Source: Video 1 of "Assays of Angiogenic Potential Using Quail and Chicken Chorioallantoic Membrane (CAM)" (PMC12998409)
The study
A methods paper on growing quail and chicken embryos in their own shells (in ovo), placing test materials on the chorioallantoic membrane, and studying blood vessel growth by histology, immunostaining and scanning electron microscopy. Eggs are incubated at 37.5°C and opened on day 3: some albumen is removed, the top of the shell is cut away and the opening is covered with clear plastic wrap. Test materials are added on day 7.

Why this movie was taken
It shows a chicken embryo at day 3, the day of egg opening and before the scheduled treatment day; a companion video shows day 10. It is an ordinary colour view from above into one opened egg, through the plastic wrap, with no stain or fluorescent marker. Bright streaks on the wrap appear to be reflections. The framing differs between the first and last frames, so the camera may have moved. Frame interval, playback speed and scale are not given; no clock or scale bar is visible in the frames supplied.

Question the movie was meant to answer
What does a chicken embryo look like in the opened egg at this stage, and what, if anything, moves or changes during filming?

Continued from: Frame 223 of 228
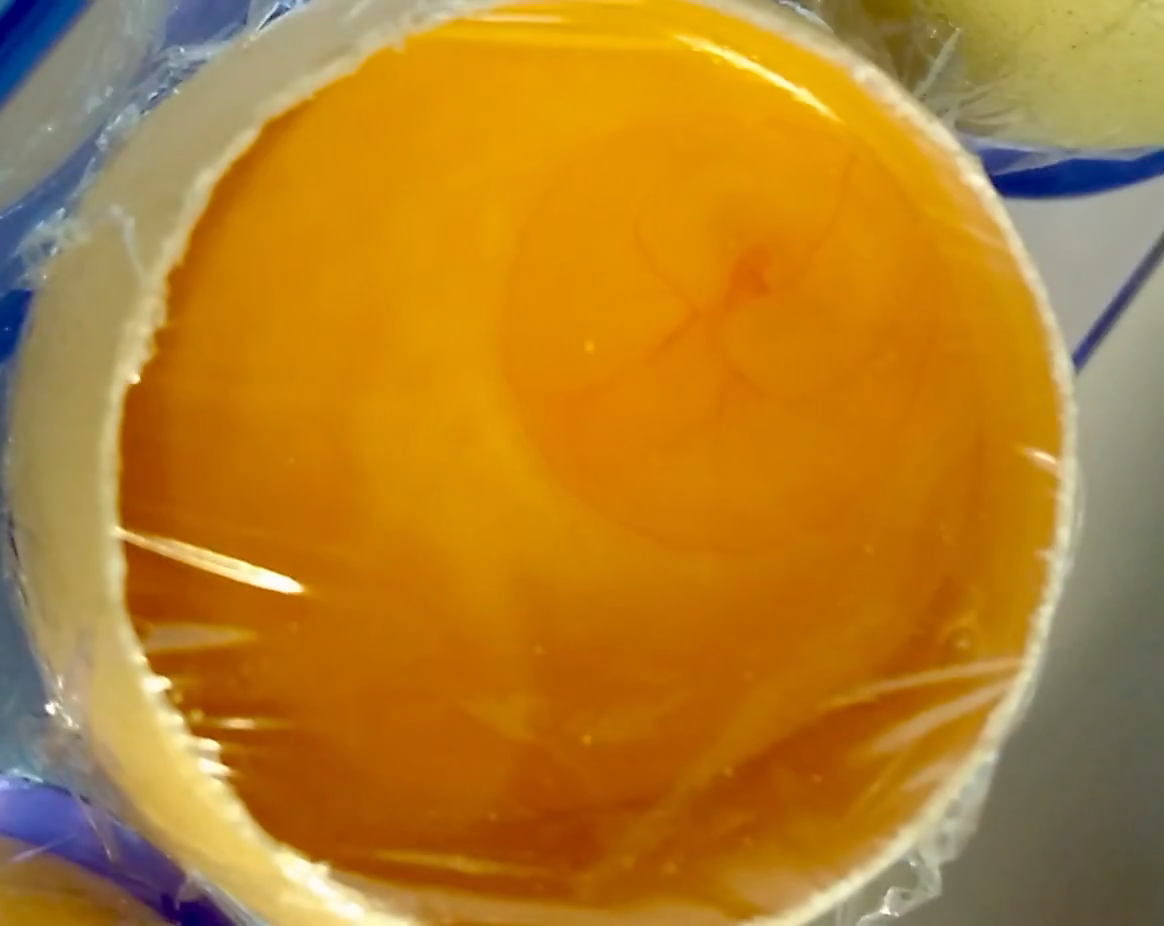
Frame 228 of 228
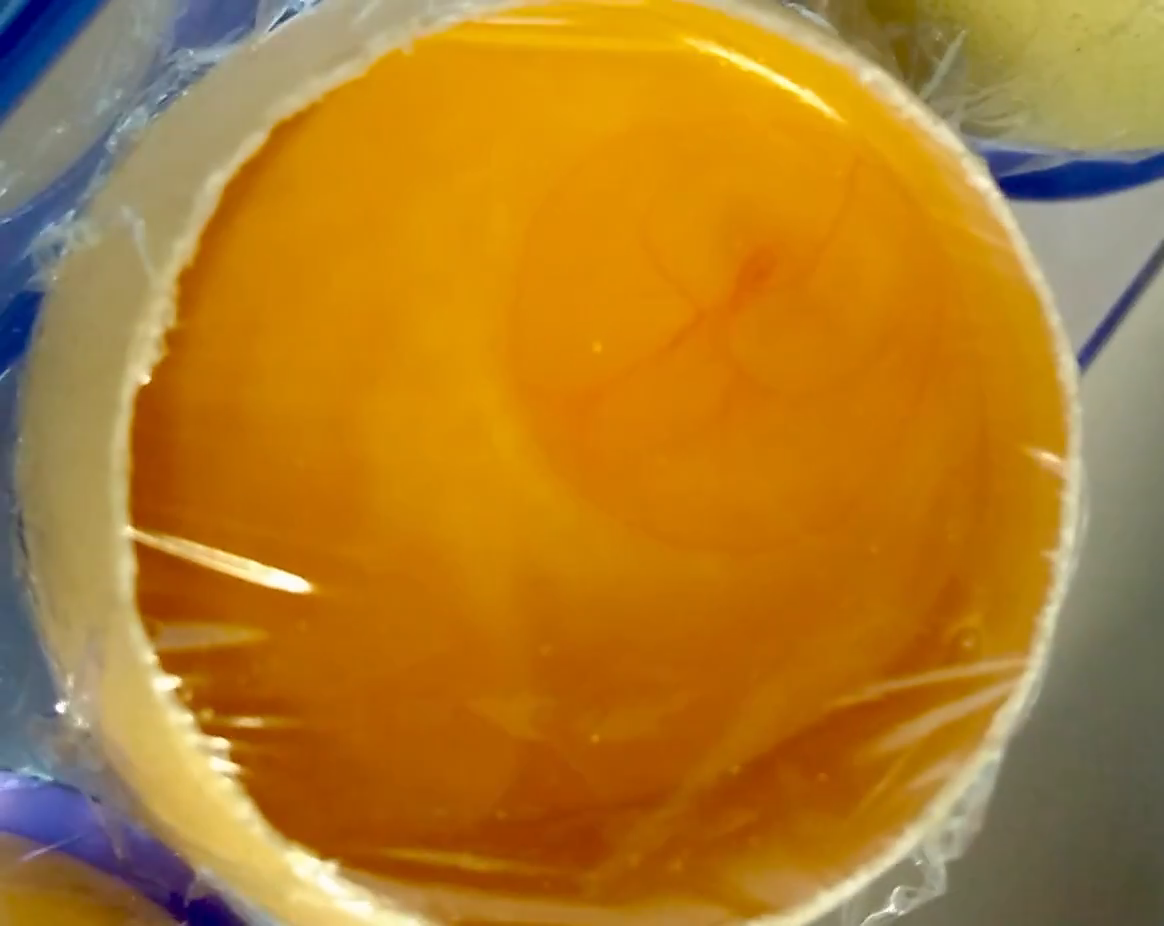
The heart ends the film as it has behaved throughout, moving blood out of the bulging side of its loop. The compact triangle of frame 223 is still recognisable at 224 to 225, then narrows from about 226, and by 228 the blood forms a slim, slanted oval in line with the vitelline trunk. The vessels around it do not narrow in step, so a contracting or twisting segment of the loop explains this better than blur, although the branches are also slightly softer at 228.

Over the whole film the bulge fills 21 times, every 10.7 frames on average (range 10 to 12), with no missed beat and no slowing from start to finish. If the film plays at about 30 frames per second, that would be some 2.8 beats per second, near the 2.5 per second typical of chick hearts at about this stage (PMC3402486), but the frame rate is not given.

The yolk-sac circuit keeps its connections: the trunk, the possible anterior vitelline vein and the probable sinus terminalis are all still traceable, with no visible bleeding. The beating heart is the only change I can credit to the embryo. That shows a live embryo with an apparently intact circulation after opening, but not flow direction or vessel growth, and nothing yet about the CAM, which is not identifiable here.

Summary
The embryo lives on its yolk through a closed blood circuit. Its looped heart pumps haemoglobin-rich blood, and vitelline vessels spread across the yolk surface to a marginal vessel, probably the sinus terminalis. In chick embryos of this age, yolk-sac endoderm passes digested yolk into these vessels, and their capillaries take up oxygen.

The heart beats steadily throughout. A segment bulging on the side away from the vitelline trunk fills and empties 21 times, every 10.7 frames on average (range 10 to 12), with no missed beat and no slowing. When it is full the heart is a compact wedge or triangle (63, 95, 190, 223); when it is empty the heart is a slim oval in line with the trunk (15, 58, 153, 195, 228); open hooks are stages between (1, 44, 178). A second segment, farther along the loop, darkens as the bulge pales, so blood is probably passing between segments as each contracts and refills, though twisting could contribute.

The vessels keep their connections, without visible growth or bleeding. A branch lost at 219 returned by 220 to 223, so motion smear explains its disappearance.

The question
The movie answers this in part. The day-3 chick appears as a small, blood-dense heart loop within a rounded vascular disc on the yolk, with much visible yolk still outside it (frames 1 and 58). The embryo's trunk and allantois cannot be made out; a soft shadow beside the heart may be the head.

The only change I can credit to the embryo is the regular heartbeat. The whole egg also shifts with the camera. The beat is regular in frames, but without a frame interval it cannot be turned into beats per minute. At an ordinary 30 frames per second it would be about 2.8 per second, near the 2.5 per second typical of chick hearts at about this stage (PMC3402486). Blood flow, flow direction and vessel growth are not resolved, and no CAM is identifiable.

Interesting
1. The bulging segment empties about twice as fast as it refills, and a second segment fills as it empties. It could be the atrium passing blood to the ventricle, or the ventricle ejecting into the outflow tract. A vessel that may be an anterior vitelline vein meets the heart close to the bulge, which slightly favours an inflow position. Confidence is high for the alternation, low for the chamber. A closer view with injected tracer, or optical coherence tomography, would show the order of filling.

2. The rhythm stays even, and the vitelline vessels show no visible pulse in step with it. In other work, chick hearts at 72 to 75 hours slowed from about 100 to about 10 beats per minute at room temperature (PMC10586597), so strong cooling during filming is unlikely. The missing vessel pulse probably means that walls stretch too little to see; changes of about 5% in the main trunk's contrast should have shown. Confidence is high for the steady rhythm and moderate for the lack of a large pulse. Film at a known frame rate and temperature, with enough magnification to measure vessel width.

3. A paler yolk band borders one side of the disc (1, 153, 228). It could be yolk covered by advancing, still vessel-free yolk sac, but lighting or yolk colour could explain it. Confidence is low. Histology across the band, or imaging over several hours, would show whether vessels later enter it.

